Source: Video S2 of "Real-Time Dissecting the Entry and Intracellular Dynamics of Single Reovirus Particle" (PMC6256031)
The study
The authors label a fish reovirus, Scophthalmus maximus reovirus (SMReV, non-enveloped), with quantum dots and follow single particles in living grass carp fin (GCF) cells, together with inhibitor tests and electron microscopy.

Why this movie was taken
It is one of two example tracks of single particles in untreated host cells; this one was filmed in the cell periphery region, the other in the central cytoplasm. Virus was biotinylated, bound to cells at 4°C and tagged with streptavidin quantum dots, so red reports labelled virus. No cell structure is labelled in the frames shown. It is a single panel from a spinning-disk confocal microscope (100x objective, 25°C). A thin line with a small circled cross is drawn over the image; the matching figure uses such lines for the particle's trajectory. The movie plays at 10 frames/s; the real frame interval is not stated, and the frames shown have no clock or scale bar.

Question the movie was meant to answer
How does a single virus particle move in the periphery of a living host cell: how fast, and with what kind of path?

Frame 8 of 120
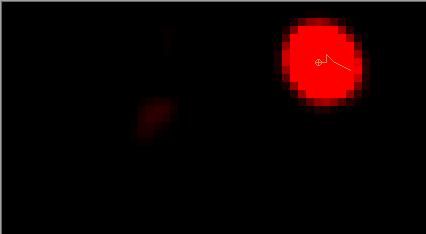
A fish reovirus particle is at the edge of a living grass carp fin cell, and so far it has moved only a short way along a crooked path. The drawn track bends several times and spans less than half the width of the quantum-dot spot. The spot is saturated and blurred by the optics, so its width says nothing about virion size; virions of this reovirus are about 70-80 nm across (PMC3135578), and brightness alone cannot exclude a small cluster. A much dimmer signal nearby, with a fainter one beside it, may be other labelled particles out of focus or carrying fewer dots.

The virus has no envelope to fuse with the cell. A related fish reovirus enters by clathrin- and dynamin-dependent endocytosis and needs endosome acidification (PMC4754963); in mammalian reoviruses, endosomes strip outer capsid proteins before a core crosses into the cytoplasm. At the periphery, a particle might diffuse with its receptor, be held by the actin-rich cortex, or ride in a vesicle pulled by myosin on actin or by dynein on microtubules.

The movie asks which kind of motion occurs here: confined jitter, drift or directed runs. The dimmer signal has already moved about as far as the virus in the same direction, so this first advance may be shared rather than the particle's own. With membrane, endosomes and cytoskeleton unlabelled, the particle could still be outside the cell or already internalised.

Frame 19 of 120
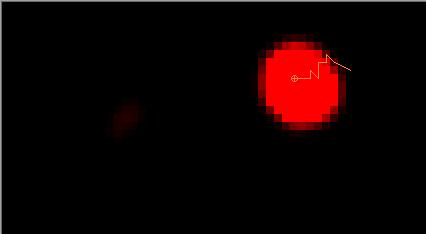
The reovirus particle keeps drifting, in one net direction. It first moves one way, then turns by roughly a right angle and shifts toward the side where the dimmer signal lies. Net displacement is still less than the width of the spot.

The two legs may have different causes. The dim signal hardly follows the first, so that motion probably belongs to the particle or its local anchor. It moves in the same direction during the second, by at least as much, suggesting a shared push: cortical actin flow, movement of the cell edge, or simply drift of the sample. Motor transport of the virus is therefore not needed to explain that leg.

The small back-and-forth between them is about one camera pixel, too little to show that the particle is hindered. Drift is favoured over tight confinement, with no sustained run that outpaces it, though uptake into a vesicle remains undetermined.

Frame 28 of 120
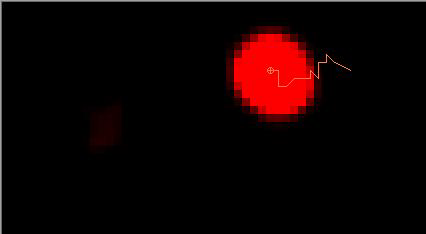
The virus particle continues its slow advance in the same net direction, with a small sideways detour. It shifts about three camera pixels toward the dim signal's side, at roughly its average pace so far, and its total displacement is now about the width of its spot. No fast run appears.

Most of this advance is again shared, because the dim signal moves a similar distance the same way. Retrograde actin flow in the cortex, retraction of the cell edge or sample drift could carry both, and the frames cannot separate them.

Late in the interval the virus also shifts about two pixels at right angles to the drift, while the dim signal does not follow and if anything moves slightly the other way. This part is probably the particle's own: a loose receptor or vesicle shifting within the actin mesh, or a brief motor pull. One such step cannot distinguish these, nor show whether the virus has been internalised.

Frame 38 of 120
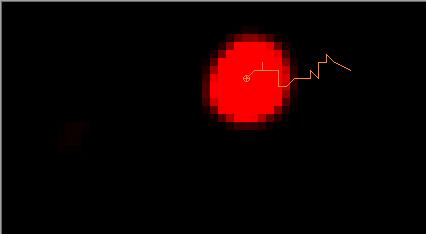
The virus particle keeps creeping the same way, at close to its earlier average pace. It moves about three camera pixels in small, separate steps, and its net displacement now exceeds its spot's width. It has not doubled back along this axis by more than a pixel, so persistent slow transport or drift explains the path better than free diffusion of a receptor-bound particle.

The cause again looks mostly shared. The dim signal moves about four pixels the same way, and in the last step both also shift together toward the side, about a pixel each. Cortical actin flow or cell-edge movement would carry neighbours like this, as would stage drift. The dim signal's extra shift comes early and is too faint to measure well.

The virus also gives back part of its earlier sideways detour, so that excursion was probably local wobble on a slowly moving anchor rather than a motor run. The dim signal fades, from defocus or quantum-dot blinking perhaps; uptake remains unresolved.

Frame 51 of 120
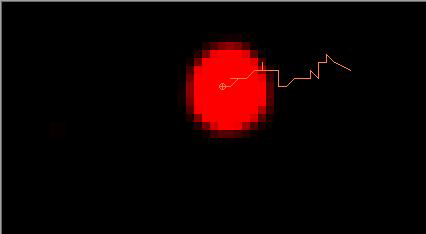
The virus particle keeps creeping in the same direction, still with no burst. It advances about three camera pixels, perhaps a little slower than before but within tracking error, and its net displacement is now roughly one and a half spot widths. It moves in single-pixel steps with pauses between them, and one step is briefly reversed. Steps this small are at the tracking limit, so they could be an actin-held particle slipping and catching, or smooth drift read out pixel by pixel.

The dim signal again moves the same way, by about two pixels, so cortical actin flow, cell-edge movement or stage drift still explains most of the advance. It does not clearly share the virus's one-pixel sideways step. It also vanishes and returns, which fits quantum-dot blinking or a signal near the detection limit.

The lack of a burst does not tell actin from microtubules. In other cells, a coronavirus crept along microtubules at about 0.03-0.1 µm/s (PMC6362069), a range that includes the roughly 2 µm/min of papillomavirus carried by actin retrograde flow (PMC2518865). Uptake remains unresolved.

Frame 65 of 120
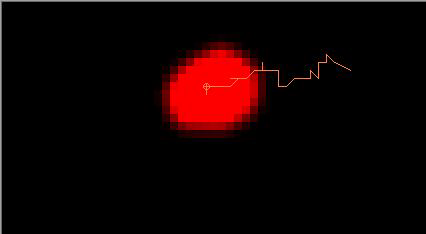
The virus particle still creeps the same way, but more slowly. It advances about two camera pixels, in two single steps separated by pauses, plus a one-pixel sideways excursion that reverses. Slowing fits an anchor in actin that catches more than it slips, or a weaker shared drift.

The dim signal moves about five pixels in that direction and is last traced near the edge of the field, so it has probably left the view rather than lost its label. On its way out it pulls ahead of the virus. If that faint position can be trusted, uniform stage drift can no longer explain everything; cortical flow that varies from place to place, or separate movement of the two objects, fits better.

Late on, the virus spot stretches obliquely, its leading edge advancing further than its trailing edge. At this slow pace motion blur is an unlikely cause. The label may contain two sources beginning to separate, such as clustered virions or particles sharing a vesicle, but tilt or defocus could produce the same shape. This reopens the single-particle question; uptake remains unresolved.

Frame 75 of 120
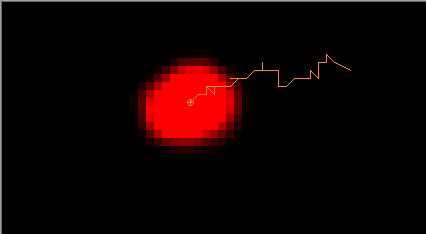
The virus particle stalls and then moves on, ending two to three camera pixels farther along its usual direction and two to the side. In the first half of the interval it steps back one pixel and makes a tiny loop around the same place. It then resumes in single steps, the last of them diagonal, so the path now slants. An anchor catching and releasing in cortical actin, or a vesicle briefly held in that mesh, could move like this, although the loop itself is at the tracking limit.

The dim neighbour is gone from the field, so nothing shows whether this new sideways shift is the particle's own or is shared through cell movement or stage drift.

The spot's oblique stretch relaxes briefly during the stall, then returns and keeps the same orientation to the end of the interval, without growing. A fixed orientation would fit two unresolved labels moving together, or a steady optical effect such as tilt, better than random blinking. A tight cluster and uptake both remain unresolved.

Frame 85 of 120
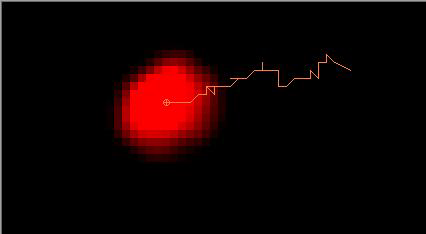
The virus particle resumes its creep at close to its overall average pace, so the slowing and stall seen earlier were temporary. It tries one step forward, falls back, then advances about three camera pixels in single steps with short pauses. All of this follows the usual direction, so the sideways slant has not continued. The virus has now travelled a little over two spot widths. Persistent carriage with brief catches describes the path; cortical actin or a vesicle held in it could provide that, but with the dim neighbour gone, cell-edge movement or stage drift would look the same.

The spot's bright core begins to shrink, leaving a dimmer shoulder on its trailing side that persists through the later part of the interval. Defocus alone should soften both sides alike, so a weaker label lagging behind, or the particle tilting out of the focal plane, is possible; loss of quantum-dot brightness could also contribute. The outer leading and trailing edges advance about equally, so the movement is not just a shape artefact. A tight cluster and uptake remain unresolved.

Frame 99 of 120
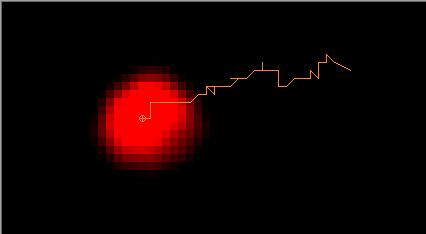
The virus particle moves a little below its average pace, and its course bends sideways. It steps forward and back once, advances about two camera pixels, shifts about two pixels to the side while forward progress pauses, then steps forward again. The sideways shift is toward the same side as the earlier slant, so that slant has resumed. The spot's edges move too, so this is more than a change of shape.

A bending cortical actin flow, or a vesicle or receptor anchor caught and then redirected by the mesh, could produce this path. Cell-edge movement or drift remains possible with no neighbour visible for comparison. No sustained burst appears.

Net displacement is about two and a half spot widths. The spot's outline alternates between oblique and rounder, but its bright core stays oblique and stays shifted toward the leading side, with the dim shoulder behind it throughout. So steady an asymmetry is not what quantum-dot blinking should give. A dimmer second label or a tilted, slightly defocused image fits better, and neither is shown to be separating. Uptake remains unresolved.

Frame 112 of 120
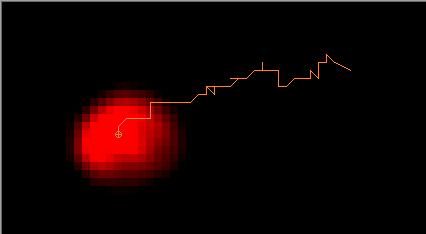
The virus particle keeps its average pace and turns further to the side, this time without stepping back. It pauses briefly, advances about three camera pixels in separate steps, and near the end shifts two pixels toward the same side as the two earlier slants. Three shifts with no lasting return look less like random wobble and more like a carrier changing course.

Curving cortical actin flow, or a vesicle or receptor anchor redirected along differently oriented actin, could do this; cell movement or stage drift could still contribute. Without a visible cell outline, I cannot say whether the particle is heading inward. Net displacement is now nearly three spot widths.

The dim trailing shoulder widens. The spot's outer edges advance about equally, but its bright core shrinks and ends further forward within them. The particle may be moving out of focus at a tilt, or a brighter label may be edging ahead of a dimmer one; dimming of the label could add to either. Uptake and a tight cluster are unresolved.

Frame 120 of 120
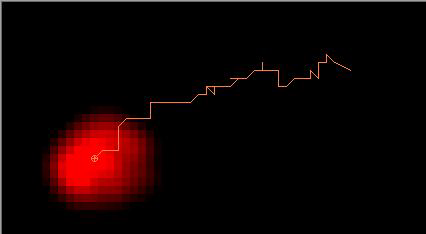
The virus particle ends with its quickest net advance of the movie, about four camera pixels diagonally, nearly twice its average pace. It waits, shifts two pixels toward the same side as before, moves two along its usual direction, then steps diagonally. All the spot's outer edges move together, so the particle or its carrier has really moved, although pixel-level error makes the speed-up uncertain. No step reverses, so the bend is now sustained. Curving actin flow or a redirected vesicle could cause it, but so could cell movement or drift. The bright core shrinks further, so the particle may also be changing depth, or its label is dimming.

Overall, the peripheral particle travels persistently along a crooked path, with catches, brief reversals and a late turn. Net displacement is just over three of the spot's early widths, a little over half of the path drawn. This argues against tight confinement. It does not identify the carrier: early on a dim neighbour made nearly the same advance, and without a time scale neither actin nor microtubule transport can be excluded. True speed needs the frame interval and scale. Uptake and a tight cluster remain unresolved.

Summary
A reovirus lacks a membrane to fuse with its host. A related fish reovirus enters by clathrin-mediated endocytosis and needs acidified endosomes (PMC4754963); mammalian reoviruses lose outer capsid proteins there and release a core into the cytoplasm. None of these stages is identifiable here; the movie shows only how one quantum-dot-labelled particle or tight cluster travels near a fin cell's edge.

The particle advances persistently from the start. From frame 1 to about 45 a dim neighbour moves almost in parallel, so much of this motion is probably shared: cortical flow, cell-edge movement or stage drift. The virus's early sideways steps are not shared and are probably its own. Progress slows between frames 38 and 65, stalls briefly between 65 and 70, then resumes. The neighbour is last seen at the edge of the field near frame 62, so the later motion has no reference. After frame 65 the course bends increasingly sideways, and it turns most sharply between frames 99 and 120.

Net displacement is about 34 camera pixels, roughly three of the spot's early widths. Carriage by actin or an actin-held vesicle remains a guess. The 120 frames last 12 s in playback; real duration is unknown.

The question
The movie answers this partly. Path type is fairly clear: the particle follows a crooked but persistent course, with pauses, small reversals and a late bend. Frames 8, 38, 65, 99 and 120 show net progress, and net displacement is a little over half of the drawn path. Tight confinement is therefore unlikely, but shared movement could make even a locally confined particle appear directed.

Speed is answered only relatively: about 0.3 camera pixels per frame on average, falling to about 0.13 from frame 51 to 65 and reaching about 0.5 from 112 to 120, the quickest stretch. In the companion movie of the central cytoplasm, a particle covers about twice as much per frame, in bursts between stalls, but the two compare only if interval and magnification match. Without frame interval and scale, "slow" cannot be given in micrometres per second. Pace would not name the carrier anyway: a coronavirus on microtubules moved at about 0.03-0.1 µm/s (PMC6362069), and papillomavirus in actin retrograde flow at about 2 µm/min (PMC2518865), within that range.

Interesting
1. The virus and its dim neighbour travel together. Between frames 8 and 38 each shifts about 10 camera pixels in nearly the same direction. Their progress rises and falls together along that line (correlation about 0.8 over five-frame windows) but not across it. In the central-cytoplasm movie, neighbours shift only a few pixels while the tracked particle crosses the field. Both objects here may ride one cortical flow, or the sample may drift. The co-movement is fairly certain, its cause is not. Immobile beads on the glass plus labelled actin would separate these.

2. The particle's course turns progressively, from nearly straight before frame 65 to roughly 30° off it by the end. A carrier may be following curved flow or switching filaments, or the drift may have changed direction. The turn is clear, active steering is not. Two-colour imaging with actin, microtubules and the cell edge, with acute inhibition of each filament system, would test it.

3. The label becomes lopsided. An oblique stretch appears from about frame 61; from about frame 78 the bright core shrinks and shifts toward the leading side, leaving a dim trailing shoulder that lasts to the end. The particle may be moving in depth, perhaps inward, or a dimmer second label may lag behind; bleaching, tilt or focus drift could contribute. Confidence in a cause is low. Unsaturated three-dimensional tracking with an endosome marker or a pH-sensitive label would test uptake.

